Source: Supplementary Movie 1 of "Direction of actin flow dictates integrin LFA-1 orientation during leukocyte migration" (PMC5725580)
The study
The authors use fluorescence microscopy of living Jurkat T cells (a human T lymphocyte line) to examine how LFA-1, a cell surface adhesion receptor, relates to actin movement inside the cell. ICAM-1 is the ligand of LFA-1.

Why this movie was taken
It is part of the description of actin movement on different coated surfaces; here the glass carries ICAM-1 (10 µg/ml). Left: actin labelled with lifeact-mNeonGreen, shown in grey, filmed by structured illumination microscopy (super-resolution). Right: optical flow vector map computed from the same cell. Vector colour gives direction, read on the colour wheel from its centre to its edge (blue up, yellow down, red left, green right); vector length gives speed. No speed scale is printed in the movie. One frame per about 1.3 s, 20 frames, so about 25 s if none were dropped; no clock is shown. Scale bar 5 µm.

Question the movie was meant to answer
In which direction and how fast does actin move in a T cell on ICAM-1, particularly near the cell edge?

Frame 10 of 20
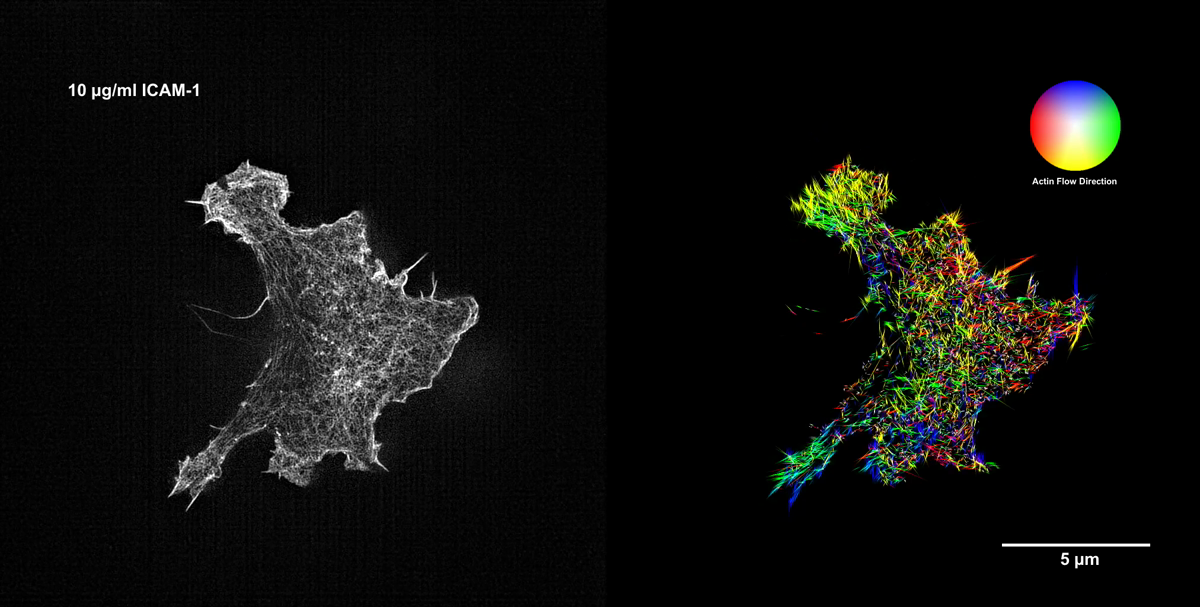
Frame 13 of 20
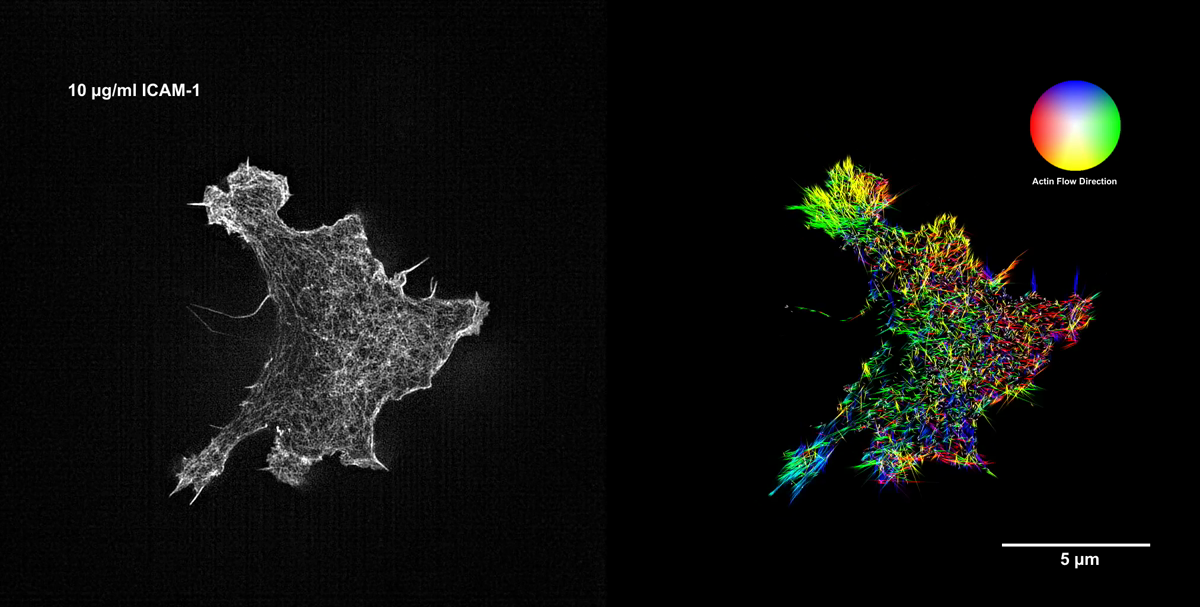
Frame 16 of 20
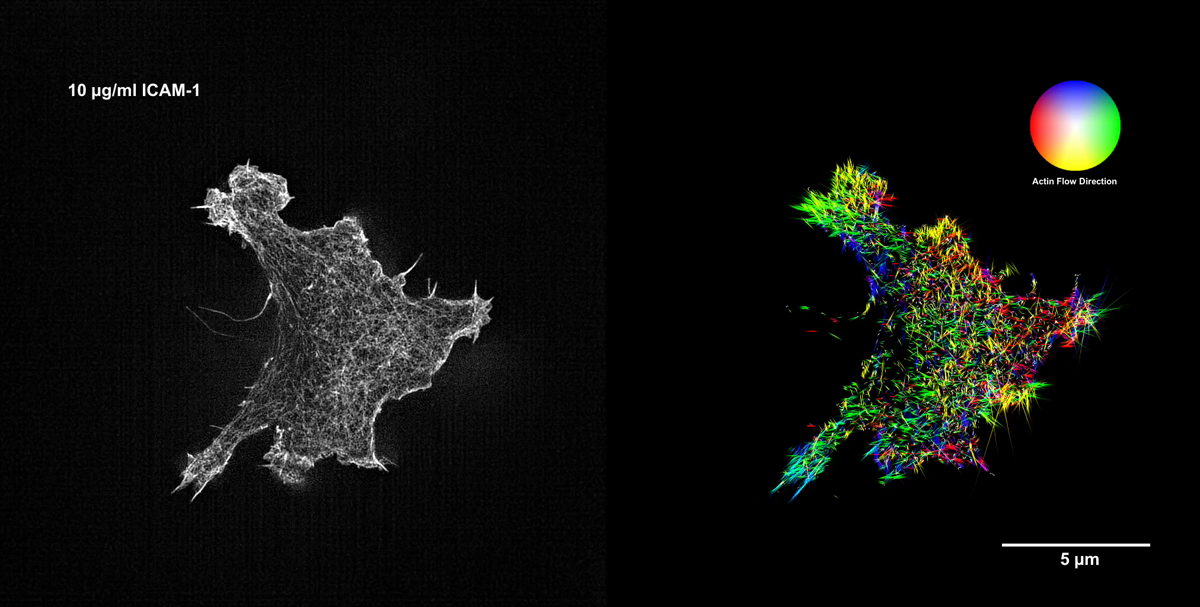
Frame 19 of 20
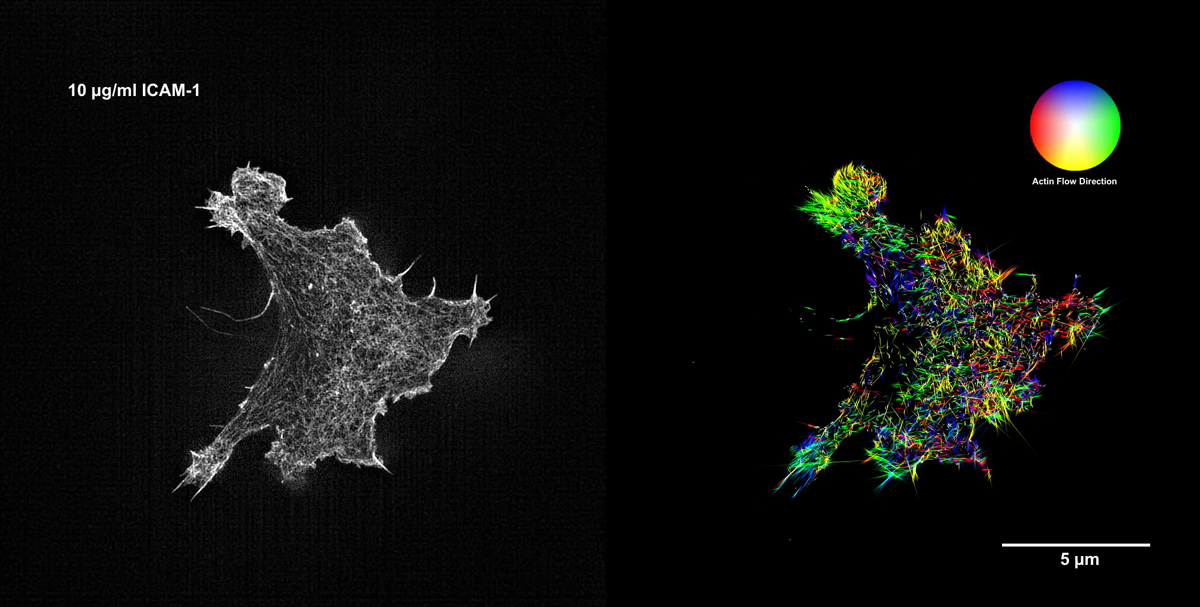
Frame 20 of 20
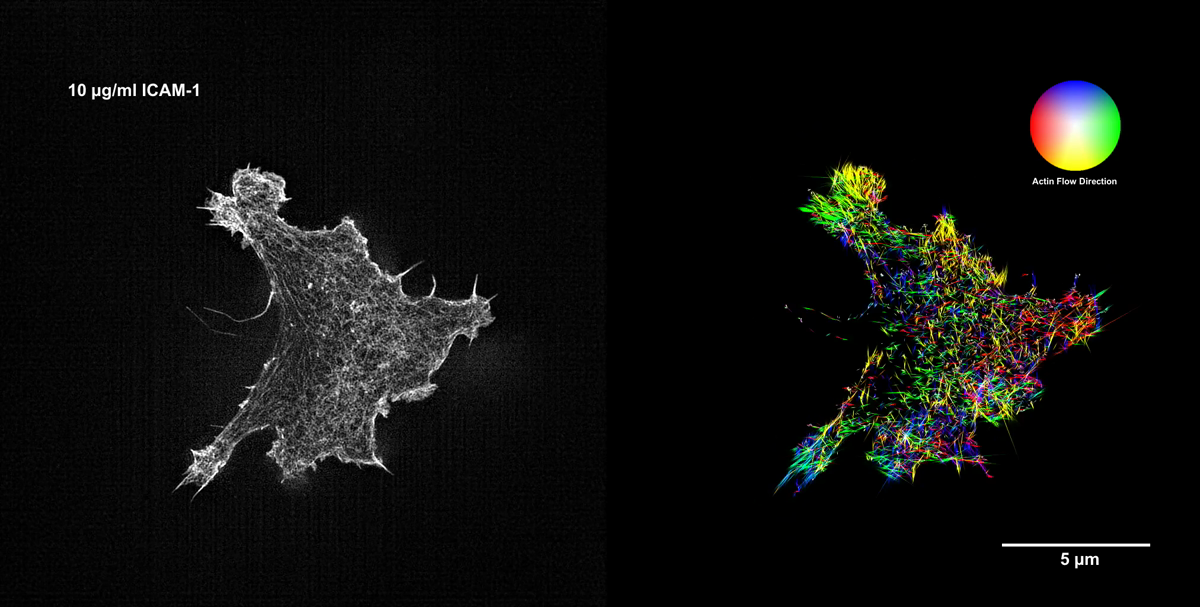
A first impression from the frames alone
New actin fringes appear within seconds in front of a nearly stationary network, and the active site moves from tip to flank. In the frames, the tip gains a thin ragged fringe of about 0.3 µm, mostly around frames 12-13, then stalls. A second fringe builds along the lower flank from about frame 17 and thickens sharply at frame 20. Trackable actin behind the tip slides only about 0.005 µm/s. Assembly bursts at lamellipodia are well known. What is less expected is a burst with so little retrograde flow behind it, and its reappearance on the neighbouring flank as the first site stops. A second tuft next to the flank fringe is compatible with lateral spreading. Inference: either a travelling Arp2/3 or Rac activity wave along the edge, two competing sites sharing a limited pool, or two independent bursts. Engaged LFA-1 could hold the older network still while new actin is added in front.

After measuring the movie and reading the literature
T cell edge pushes out in local bursts
In one T cell on ICAM-1, a thin new actin fringe appears at the tip of a lobe and, about 8 to 10 seconds later, two more appear on its flank while the edge between them shrinks, which fits separate local bursts better than one wave travelling along the edge, although one cell cannot settle it.

What cannot be tested comes first. There is one ICAM-1 actin movie, one cell, about 25 s, with no membrane marker, Arp2/3 or Rac reporter, or LFA-1 block. The mechanism is therefore open.

The fringes are real. At the lobe tip the edge moves from 1.64 to 2.06 µm between frames 10 and 15, then stops. On the lower flank it is still until frame 17, then moves 0.27 µm by frame 20; a tuft beside it moves about 0.3 µm. Brightness, sharpness and frame differences are steady, so drift, focus jumps and splices are unlikely.

The first reader's account needs corrections. The tip had already burst once, at frames 3-5, and fallen back. Actin behind it is slow but not still: 10-12 nm/s before, about 5-6 around the second burst, and 8-13 at the end, with large uncertainty near frames 9-14; behind the flank it is near zero. The colour flow panel tends to run ahead of the grey panel and should not time events.

A wave from tip to flank is not supported. Both edge sectors between them (2 of 2) shrink throughout; the tuft, farther from the tip, starts no later than the nearer flank; and a lower corner grew during the tip burst, which also argues against a simple shared pool. But some evidence points the other way. The flank also bulged by about 0.07 µm after the first tip burst, so both tip bursts (2 of 2) were followed by flank movement, with unequal delay and size and with that first rise already under way. At frame 20 the flank fringe reaches the near end of the gap. Separate local bursts remain the simplest reading, at about 65%, but one clear pair cannot exclude coupling. A flap folding down may add to the tip event.

Slow flow on ICAM-1 is the paper's own result: 17 nm/s on average, with near-level streaks beside a stepped edge in Supplementary Fig 3b. My one-window checks in Movies 2 and 3 did not reproduce the paper's difference between surfaces, so I lean on the paper for that. LFA-1 as the brake is inference. The fringes and their order were not found in the text, figures or supplements read.

In fibroblasts, protrusion ahead of a slow adhesion-held network, with flow near 8 nm/s, is described; transient lamellipodia at random sites have been modelled. What remains new is only the cell type, surface and small, fast scale, in one cell. Movie 3 shows a similar patchy edge by eye. Interest is low.

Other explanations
(1) Lateral or coupled Rac/Arp2/3 activity, about 14%. For: flank moved after 2 of 2 tip bursts; apparent 0.4 µm/s (about 3.5 µm in about 9 s) for the clear pair. Against: shrinking edge between, tuft not later than nearer flank, unequal delays. A signal that lifeact does not show cannot be excluded. (2) Two sites competing for a limited pool, about 10%. For: tip stalls at f15-16, flank starts at f18-19. Against: lower corner and tip grow together at f11-15. (3) Existing flap focusing, folding down or filling with lifeact, about 8%. For: a blurred flap at the tip before f10; no membrane marker. Against: flank fringe builds from teeth on a sharp edge with no visible haze. (4) Drift, focus jump or splice, about 1-3%: global measures steady.

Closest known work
Nearest opened: PMC2535565 (Alexandrova 2008, passages). Same: edge extension by lamellipodial protrusion, then local slowing of actin flow within seconds, over a slow lamella (0.5 µm/min, about 8 nm/s). Differs: spreading fibroblasts with paxillin imaged and fast lamellipodial flow. PMC3914813 (Zimmermann and Falcke 2014, passages). Same: transient lamellipodia at random sites; it also reviews lateral waves and bulges that split and travel. Differs: a model, fitted to epithelial data on a scale of minutes. Not opened: PMC5778112 (integrins slow actin flow in T cell synapses), PMC5923236 (varied local protrusion), PMC3206032 (ventral adhesive waves). Left as new: only the setting and scale, one Jurkat cell on ICAM-1 with 0.3-0.4 µm fringes in 4-7 s.

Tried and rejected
Whole-contour kymograph: too coarse at concave and filopodial parts. Flow panel for timing: rejected, it runs ahead. Tracking the old tip edge by peaks: no clean track. Patch counts in Movie 3 failed on the scale bar, so Movie 3 was judged by eye. Cross-surface check of my flow tracker, one window each: Movie 2 gave 16-17 nm/s against the paper's 71 and Movie 3 gave 48 against 34. This did not reproduce the paper's difference between surfaces; window placement may be the reason but was not tested. So my measurements do not show that ICAM-1 slows flow; that rests on the paper. No permutation test of burst order: too few events.

